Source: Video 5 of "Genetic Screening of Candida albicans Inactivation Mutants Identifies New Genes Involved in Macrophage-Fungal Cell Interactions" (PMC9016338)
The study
The authors screen a library of conditional mutants of the fungus Candida albicans for their interaction with cultured macrophages, then delete selected genes and film the deletion strains with macrophages.

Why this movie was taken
It is a direct comparison of two strains in one well. Mouse RAW 264.7 macrophages (no fluorescent label, seen in transmitted light) are mixed with wild-type C. albicans carrying RFP (red) and a kre1 null mutant carrying GFP (green); both strains come from the CAI4 background. KRE1 encodes a cell wall glycoprotein linked to beta-glucan synthesis. The colours mark strain only and do not report engulfment or cell death. Single panel, bright field merged with red and green, 40X, 37 °C, 5% CO2. The movie covers 4 h in 49 frames, so about 5 min per frame (inferred). No clock or scale bar is visible in the frames supplied. The caption heading says KRE1, but its shared text names both opy1 and kre1 mutants.

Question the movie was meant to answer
How do macrophages interact with and take up each of the two strains over time, and does uptake differ between them?

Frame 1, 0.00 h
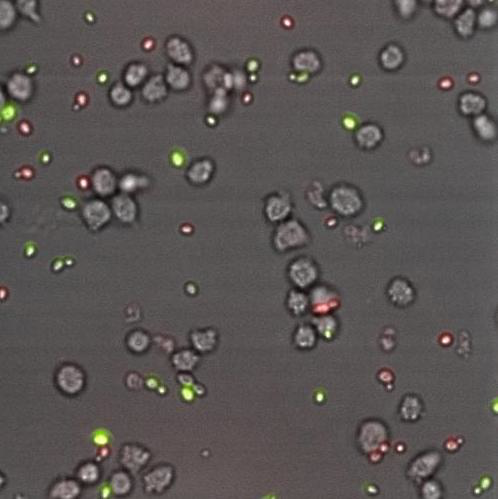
Two partners meet here: RAW 264.7 macrophages, which hunt and engulf, and *Candida albicans* yeast, whose cell wall decides how they are recognised. In other work, macrophage receptors bind beta-glucan (Dectin-1) or mannans, and actin then drives the membrane around the yeast to form a phagosome; unmodified RAW 264.7 cells express very little Dectin-1 (PMC5897098), so other receptors probably matter more here. At 37 °C the yeast can also switch to hyphae, which may stretch or kill the phagocyte. In other work a *kre1* null had shorter beta-1,6-glucan chains but normal overall wall composition (PMC11620752), so its loss could change adhesion, ligand exposure or filamentation only subtly. With RFP wild type and GFP *kre1* sharing the same macrophages, each strain is the other's control.

The encounter is just beginning. Both strains are ovoid yeast, several with buds and none with hyphae, and they are present in broadly similar numbers, mostly free between macrophages. The macrophages are mainly rounded, singly or in small clusters, with little spreading, and a few faint, granular bodies are probably dying cells or debris. Some contacts exist already: wild-type yeast sit against a large macrophage, and *kre1* yeast touch others. Wild-type cells overlap one macrophage in the central cluster, but a single focal plane cannot separate engulfed yeast from attached ones. No strain preference can be judged yet.

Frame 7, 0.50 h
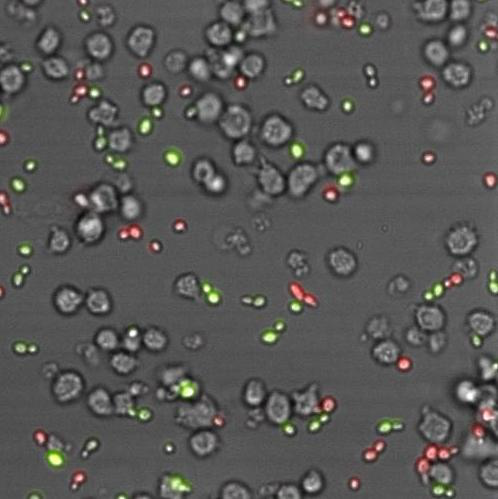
The macrophages are still in a search-and-contact phase, with little stable capture of either strain. They shift by several cell diameters between frames, and a tight cluster in the lower left assembles and then loosens. They remain mostly round, a few with small protrusions, so weak adhesion and drift probably contribute alongside crawling. More macrophages and more yeast of both strains now lie in the field, and new arrivals, probably settling from suspension, explain this better than division alone in 30 min.

Contact does not guarantee uptake. The wild-type pair that overlapped a macrophage in the central cluster stayed behind when those macrophages moved off, so it had not been engulfed. A bright *kre1* yeast likewise stays free although macrophages pass close by. Several wild-type yeast now crowd a macrophage at the lower right, while *kre1* yeast overlap others at the lower left, attached or internalised. Both strains are budding and the wild-type pair is elongated, but no clear hyphae have formed. No uptake difference is evident yet.

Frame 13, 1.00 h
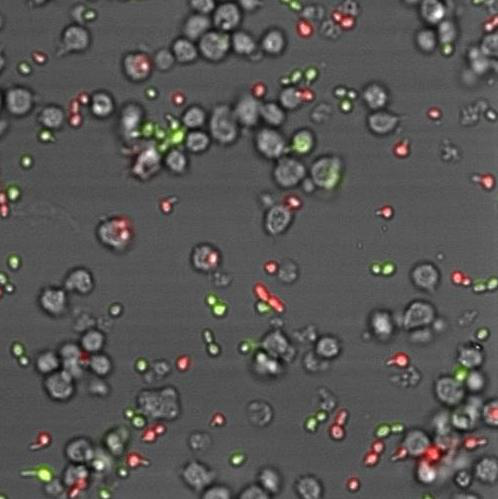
The macrophages have moved from contact to capture, and they take both strains. A macrophage touched a wild-type pair at about 0.75 h, had drawn it within its outline by 0.92 h and still holds it; another went from edge contact to overlap with a wild-type yeast between 0.92 and 1.00 h. Two *kre1* yeast that sat beside macrophages at 0.50 h now lie over cell bodies, one nearly filling its cell. Actin-driven cup closure over 5–15 min probably explains this, though one focal plane cannot prove closure. The bright, long-free *kre1* yeast has been pulled into a clump with other mutants among macrophages, probably attached rather than engulfed.

The fungi are also changing. Free wild-type yeast have begun to put out short, thin germ tubes (about 9 of 25 scored), and fewer *kre1* cells have (about 4 of 19), one of them with a long process. Numbers this small allow only a hint of slower filamentation in the mutant, and uptake itself shows no clear bias yet.

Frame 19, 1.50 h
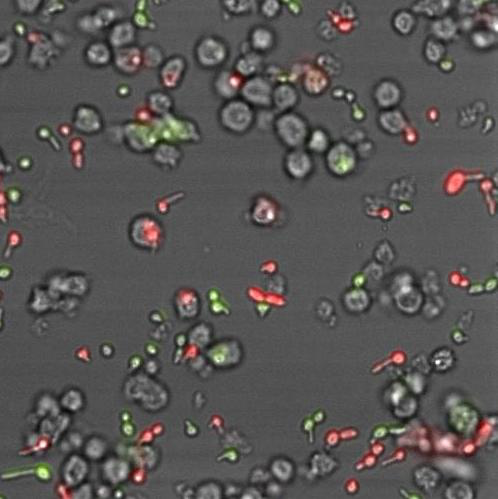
Macrophages keep taking both strains, and one cell shows that capture can be slow to commit. A wild-type yeast held at its edge at 1.00 h moves around the rim, is still protruding at 1.33 h, and lies within the outline by 1.42 h. Binding evidently lasts much longer than the final pull, probably because the actin cup stalls or retries before closing. A *kre1* yeast touching a macrophage left of centre likewise comes to lie inside a cell outline by 1.42–1.50 h. In the *kre1* clump, mutant signal now spreads over several macrophage bodies, suggesting partial uptake, though overlap and blur leave this uncertain. At 1.33 h, when focus is sharp, roughly a quarter of wild-type bodies and a third of mutant bodies lie over macrophages, so uptake shows no clear bias.

Free wild-type germ tubes have lengthened, while several *kre1* yeast are only now putting out short ones. At 1.33 h about a third of scored wild-type cells but about 4 of 27 mutants carried a tube, so the mutant may lag rather than be blocked, although the counts are too small to settle it. Longer tubes should make later engulfment harder.

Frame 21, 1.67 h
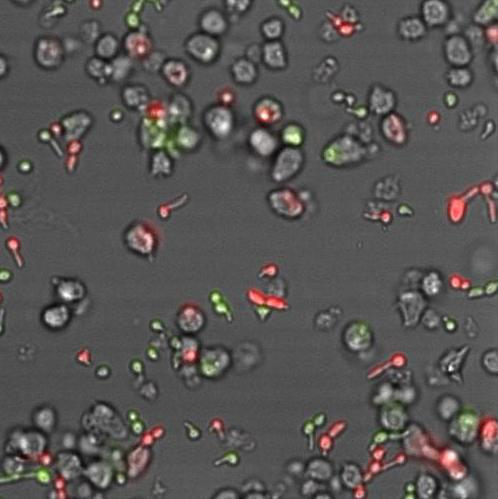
Macrophages now complete captures of both strains at similar speed, and a short germ tube does not stop them. Near the upper right, a macrophage held a germ-tube wild-type yeast sticking out from its rim at 1.50 h. By 1.58 h the fungus lies along the cell, and by 1.67 h it is within the outline of a now oval macrophage, probably because the membrane had to fit an elongated cargo. A *kre1* yeast on the edge of a macrophage right of centre moves inside its outline by 1.58 h and travels with it afterwards, which argues for firm attachment or engulfment rather than chance overlap.

One macrophage in the upper central group carries signal from both strains, so taking one probably does not exclude the other. Another, laden with *kre1*, stretches out, suggesting it remains motile.

Free wild-type filaments still look longer than most *kre1* ones. My earlier expectation that tubes would hinder uptake does not yet hold at this length, and no strain bias is evident.

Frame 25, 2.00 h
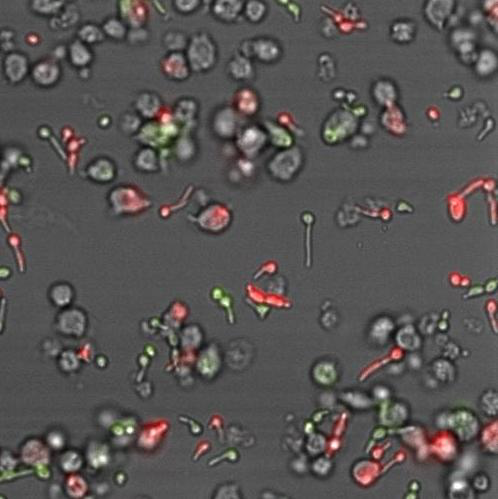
The macrophages are now clearing yeast in groups, although contact does not always end in capture. At the lower left, a wild-type pair touching a macrophage at 1.67 h is drawn along its stretched body and lies within it by 2.00 h. Two *kre1* yeast beside it stay at the cell's edge, then overlap a blurred neighbour at 2.00 h, which is not enough to call them engulfed. At the lower right, a macrophage spreads over part of a wild-type chain between 1.75 and 1.92 h and fills with RFP signal. Two wild-type cells still project from it, so uptake of the group is probably partial.

Carrying cargo does not stop movement. A macrophage holding wild-type signal crawls to a free germ-tube yeast and touches it at 1.83 h, yet has not captured it by 2.00 h; tube length, weak adhesion or its existing load could explain this.

Wild-type tubes keep lengthening, but *kre1* cells are catching up: one that settles into the field at 1.83 h, with GFP in its yeast head, already carries a long filament. Any filamentation delay is therefore variable. Uptake still shows no clear bias.

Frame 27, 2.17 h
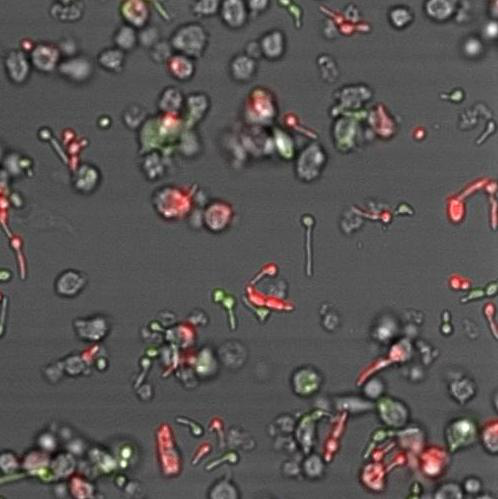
Macrophages that already hold yeast go on hunting, and they are now taking germ-tube cells head-first. Below the upper-left cluster, a macrophage laden with wild type stretches toward a free wild-type germ tube and reaches its yeast end by 2.08 h. By 2.17 h it has rounded up over that end, with the tube tip still projecting. So an existing load does not prevent another capture, at least a partial one. At the lower right, another macrophage comes to cover the head of a longer wild-type filament while most of the tube stays outside. Tube length may thus slow completion rather than contact, probably because the actin cup must advance along the whole filament.

A macrophage carrying *kre1* crawls up to a wild-type cluster but has not taken it. At the lower left, the wild-type-filled macrophage becomes long and rod-like, either crawling or stretched by growing cargo. The *kre1* pair that had lain beside it is free of any cell outline by 2.08 h, another contact that did not end in capture.

A free *kre1* filament keeps lengthening, and no uptake bias is evident.

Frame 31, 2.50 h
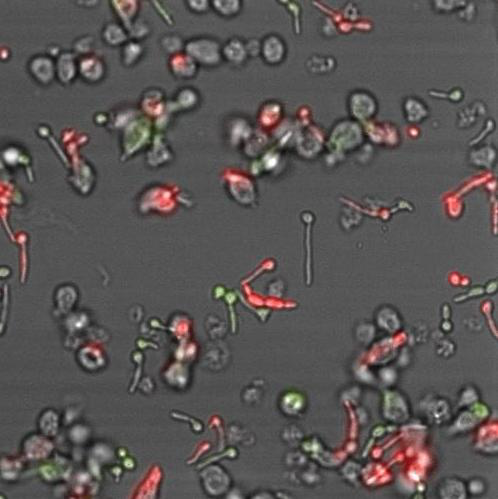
The macrophages are now working along filaments, showing that tube length slows engulfment without preventing it. At the lower right, the macrophage that covered a wild-type head stretches into a spindle along the tube by 2.33–2.42 h. By 2.50 h the filament spans its oval body, with the ends at or beyond the rim, so closure is uncertain. In the upper centre, another macrophage lies over a wild-type tube while the yeast head still projects, so capture can also start from the tube. The tip-projecting capture below the upper-left cluster has not finished after 20 min, probably a stalled cup or a tip growing as fast as membrane advances.

Cargo may be reshaping its hosts: a neighbouring wild-type-laden macrophage elongates, its RFP signal gathering at one end, and a *kre1*-laden cell becomes pointed. Internal filament growth or crawling could explain both. The rod-like macrophage moves off and tapers, favouring crawling. The free *kre1* filament lengthens further, and uptake still shows no clear bias.

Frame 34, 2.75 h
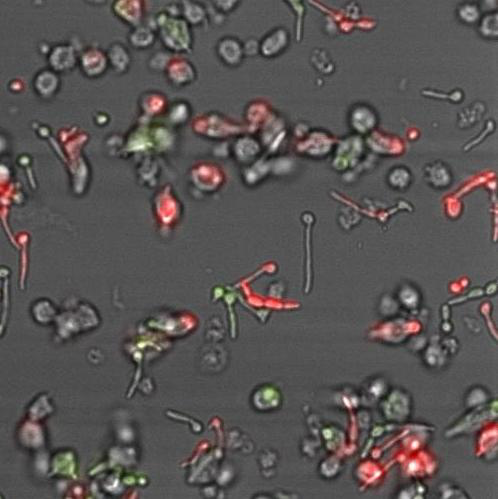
Macrophages are now crowding over germ tubes of both strains, best seen at the centre-left. There, a group already carrying wild type moves onto neighbouring *kre1* germ-tube yeast by 2.67 h, and by 2.75 h RFP and GFP overlap across the group, with one mutant tube still projecting. Blurred outlines cannot tell whether one cell holds both strains or neighbours simply lie over the tubes. Near the bottom centre, another macrophage stretches over a *kre1* filament it had only touched, so mutant tubes also seem to be approached lengthwise; closure is unproven.

Below the upper-left cluster, two wild-type-laden macrophages are briefly joined at 2.58 h by a thin RFP-bearing bridge. They separate by 2.67 h, but the bridge stays with one of them as a short process, which fits a wild-type filament it has not finished enclosing better than a transient membrane tether. The partner rounds up again, so its earlier elongation was probably motility rather than rigid filament stretching.

The free *kre1* filament lengthens slightly, uncontacted. No uptake bias is evident.

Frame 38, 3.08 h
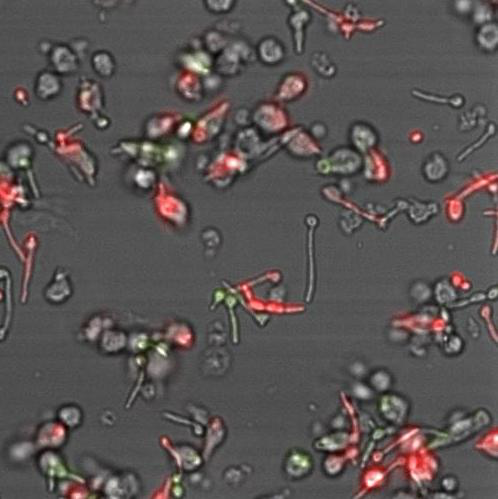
The macrophages are now carrying mixed loads and managing long filaments, and attachment often outpaces complete uptake. Sharp focus at 2.83 h shows an upper-central spindle-shaped macrophage with a wild-type filament along its length and a weakly GFP-bearing body beside it, probably both strains in one cell. At the centre-left, by contrast, the cells draw away from the mutant tubes, so the overlap there was probably not uptake.

Near the bottom centre, a wild-type filament head comes to lie inside a teardrop-shaped macrophage by 3.00–3.08 h. At the far left, a macrophage overlaps the head of a *kre1* germ tube while the tube still projects. Below the upper-left cluster, the wild-type-laden macrophage keeps its RFP-bearing process, probably a filament its cup cannot finish enclosing, yet it elongates and reaches the cluster, so it remains motile. A round *kre1*-laden macrophage near the bottom centre likewise travels several cell widths with its cargo, supporting firm attachment or engulfment.

The free *kre1* filament lengthens by roughly a tenth, still uncaptured. GFP has fallen to about half its 1.50 h level even in a compact, stationary mutant yeast, so mutant cargo may be underdetected; no uptake bias is evident.

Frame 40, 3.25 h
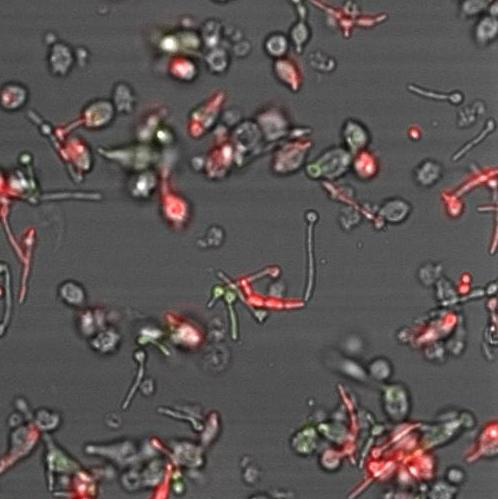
Macrophages still take in compact yeast of both strains quickly, while filaments end up shared or half-enclosed. At the upper left, a macrophage reaches a free, unfilamented wild-type yeast by 3.17 h with the yeast at its rim; by 3.25 h RFP lies within its outline. Nearby, a budding *kre1* yeast that had stayed free for a long time, and was still touched only at its bud at 3.08 h, disappears beneath that macrophage by 3.17 h and was probably captured. The same cell then holds the exposed end of a wild-type filament whose other end is already gripped, leaving one fungus bridging two phagocytes. Neither can probably seal its cup while the other holds on.

Below the upper-left cluster, the wild-type-laden macrophage shows more of its RFP-bearing process as its body shifts away, probably because it slides along an unenclosed filament. At the lower left, a *kre1*-laden macrophage becomes triangular around filaments, either by spreading over them or being stretched by them. The round *kre1*-laden macrophage crawls into the lower-right cluster, still carrying its cargo.

The long free filament has doubled in length since it arrived, and its tip now meets the end of a wild-type chain; it remains uncaptured. Cargo shape still explains the outcomes better than strain does.

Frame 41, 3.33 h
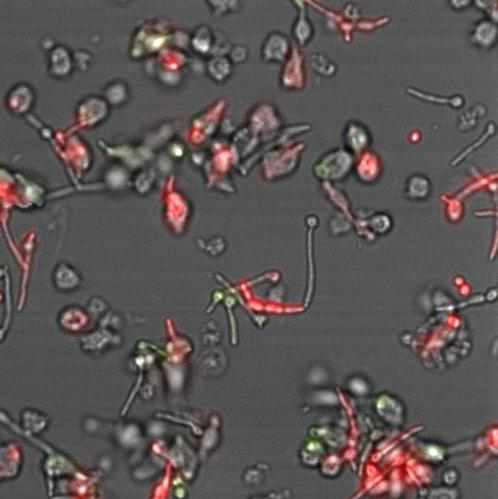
Macrophages keep converging on filaments, which then act as shared cargo that several cells pull on. At the upper left, the macrophage that has just taken a wild-type yeast moves onto the outer end of the filament array held by two neighbours, so three phagocytes now touch it. The array mixes strains: its core is a wild-type chain, but the outer filament belongs to a *kre1* yeast, whose head carried GFP earlier. Below, a long, dim filament rooted in the far-left group swings so that its shaft meets the array, probably dragged by the macrophages at its base. In that group, the upright *kre1* yeast head no longer stands free and GFP lies over the cell mass, consistent with the mutant being pulled in, though folding or overlap would look similar.

Long cargo still resists full enclosure. The wild-type-laden macrophage below the upper-left cluster draws away with its RFP-bearing process shorter and blunter, probably because its body now covers more of the filament. Near the lower centre, another turns while a wild-type filament projects from it.

At the right, granular bodies crowd an RFP-laden macrophage and hide its outline; they could be neighbouring debris or a failing host, and nothing here reports death. Uptake shows no clear strain bias.

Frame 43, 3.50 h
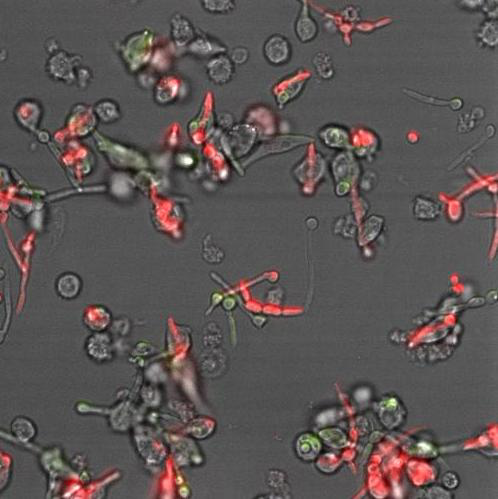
Macrophages are now carrying and reorienting filaments as cargo while complete enclosure remains uncertain. Right of centre, a macrophage pulls away from its neighbours and swings its wild-type filament from oblique to upright; the filament spans the whole body with both ends at or beyond the rim, so it is firmly held but perhaps not sealed in. The wild-type-laden macrophage below the upper-left cluster holds a bent RFP-bearing chain, possibly a filament folded to fit, as macrophages do in other work (PMC8053999).

A sharper focal plane shows the upper-central spindle still with wild-type and *kre1* signal, and reveals a second mixed load nearby: a macrophage with a wild-type filament along one side and a *kre1* yeast at its end. At the lower right, a round macrophage encloses a compact *kre1* yeast, while at the lower left a *kre1* head projects from another, probably held by its tube.

At the right, a spindle-like cell outline surrounds the wild-type filament, with the granular bodies lying alongside as probable debris. The long free filament remains uncaptured and has barely lengthened since its tip met the wild-type chain. No strain bias is evident.

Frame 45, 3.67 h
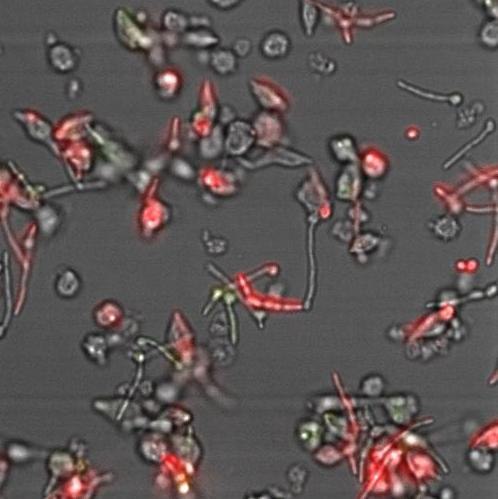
Macrophages already holding cargo keep recruiting new targets. Right of centre, the one spanned by a wild-type filament crawls to the head of the long, upright free filament and touches it by 3.58 h. By 3.67 h its tapered lower end still contacts that head, while the wild-type end is pushed aside. The free filament barely moves, so the macrophage came to it; this is contact, not yet capture. The target is a *kre1* cell: its head carried clear GFP when it settled, although that signal has since faded.

Other cells rearrange bulky loads. The second mixed-load macrophage turns and joins the central cluster, its wild-type filament now curved along one side, probably bent by cortical tension. Below the upper-left cluster, the macrophage with the bent RFP-bearing chain rounds up, yet a process still projects, so any folding was incomplete. At the lower left, a macrophage tapers toward the formerly projecting *kre1* head, perhaps spreading over it, but a focal shift prevents confirming coverage. No uptake bias is evident.

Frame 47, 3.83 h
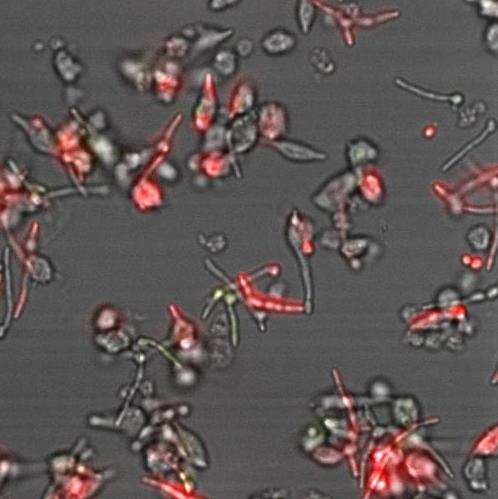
The wild-type-laden macrophage right of centre has moved from touching the long *kre1* filament to riding over it. Its body passes over the head and advances steadily down the shaft at 3.75 and 3.83 h, and about a third of the tube now lies within or beneath its outline. The far tip stays put, so the phagocyte is moving over its cargo, by an advancing actin cup or simply by crawling along it, rather than reeling it in. By 3.83 h a pale knob already shows at the cell's trailing end, so the head may not be enclosed. The RFP yeast end still bulges from its rim, so a second engagement is proceeding before the first is clearly sealed.

Below the upper-left cluster, the wild-type-laden macrophage rounds up while its process sharpens into a straight RFP-bearing chain, aligned with the neighbouring wild-type filament; this is unenclosed filament, whether one chain or two touching.

At the far left, another macrophage crawls onto a wild-type filament by 3.83 h. Both strains remain partly enclosed, with no uptake bias evident.

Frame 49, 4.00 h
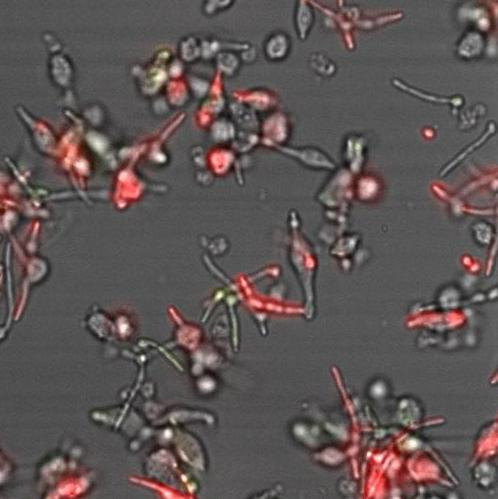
The macrophages end the movie still handling mixed loads and incomplete captures. Right of centre, the laden macrophage keeps advancing down the long *kre1* filament, carrying its RFP yeast. By 4.00 h a yeast-sized body, probably the filament's head, sticks out behind it while the far tip projects ahead. The cell has therefore probably crawled along the shaft as an open sleeve rather than sealing a cup; the body behind could instead be the end of its wild-type cargo.

Sharper focus at 3.92 h strengthens the upper-central mixed load, with a wild-type filament and a *kre1* body within one spindle outline, and also shows several compact *kre1* bodies over macrophages in the lower-right cluster. The wild-type-laden macrophage below the upper-left cluster contains several rounded RFP bodies, turns angular and meets the end of the dim filament from the far left.

A few yeast and filaments of both strains remain free and apparently uncontacted. By eye, macrophages handle both strains throughout without clear bias, and long filaments limit completion. A small difference in uptake would need more counts and an inside/outside stain.

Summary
Macrophages and *Candida* run a race here: phagocytes find, bind and engulf yeast while the fungus elongates. At 0 h both strains were ovoid yeast and the macrophages mostly round. Until about 0.5 h contacts were often lost. From 0.75 h macrophages drew in both strains, often within 5–15 min of contact, consistent with actin-driven cup closure, although some yeast stayed at the rim longer.

Germ tubes appeared by 1.00 h. *kre1* may lag early: tubes were on about 9 of 25 wild-type and 4 of 19 mutant cells at 1.00 h, and 9 of 27 against 4 of 27 at 1.33 h. By 1.67 h about half of each strain had one. These counts do not establish a delay. In the paper's film of two wild-type strains with human macrophages, the GFP strain also tended to carry fewer tubes, so the lag cannot be credited to Kre1. Short tubes still fitted inside macrophages at 1.67 h. From about 2.17 h macrophages more often covered only part of a filament, spread along it or shared it with neighbours; in other work engulfment slows once hyphae exceed about 20 µm (PMC3305454). Laden macrophages kept moving, and from 2.83 h some probably held both strains. By 3.83–4.00 h one advanced along a long *kre1* filament whose two ends apparently still projected, so coverage was not complete engulfment.

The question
The movie partly answers the question. Macrophages bind both strains and apparently internalise compact cells of both (1.00–2.00 h; 1.67 h is a good example; one of each again near 3.17 h). At 1.33 h about 9 of 36 wild-type and 12 of 39 mutant bodies lay over macrophages. Later, both strains form filaments that are only partly covered (2.75–4.00 h). I saw no clear strain bias, so *kre1* loss does not abolish recognition or uptake, but a moderate difference could easily be missed. Cells enter and leave the field, one focal plane cannot separate attached from internalised fungi, and GFP fades through the movie, so late *kre1* cargo may be undercounted. Neither rates nor killing can be judged.

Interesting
1. A macrophage moved along a filament with both ends apparently exposed (3.58–4.00 h). It may form an open phagocytic sleeve; crawling over the filament is the alternative. In other work macrophages grip long hyphae with a stable actin cuff, but unmodified RAW 264.7 cells, which have little Dectin-1, rarely form one (PMC5897098). Confidence is moderate for the movement, low for the mechanism. Test with labelled actin and membrane, 3D imaging and an outside-only fungal stain, with and without added Dectin-1.

2. GFP fades while RFP does not. A compact, stationary *kre1* yeast lost about half its signal between 1.50 and 3.00 h, while a stationary wild-type RFP pair stayed steady. GFP also falls in the paper's films of *kre1* alone and of wild-type GFP, so neither the mutation nor filamentation is needed to explain it; bleaching or loss of reporter expression are the likely causes. Confidence is high for the fading, low for its cause. Test by varying exposure and swapping the reporters between strains.

3. A few free RFP yeast, including a pair at the right, seem to stay round and unfilamented from 1.67 to 4.00 h while other wild-type cells elongate. They could be quiescent, damaged or dead. Confidence is moderate, because identity depends on tracking. Test with lineage tracking, a viability dye and a hyphal-gene reporter.

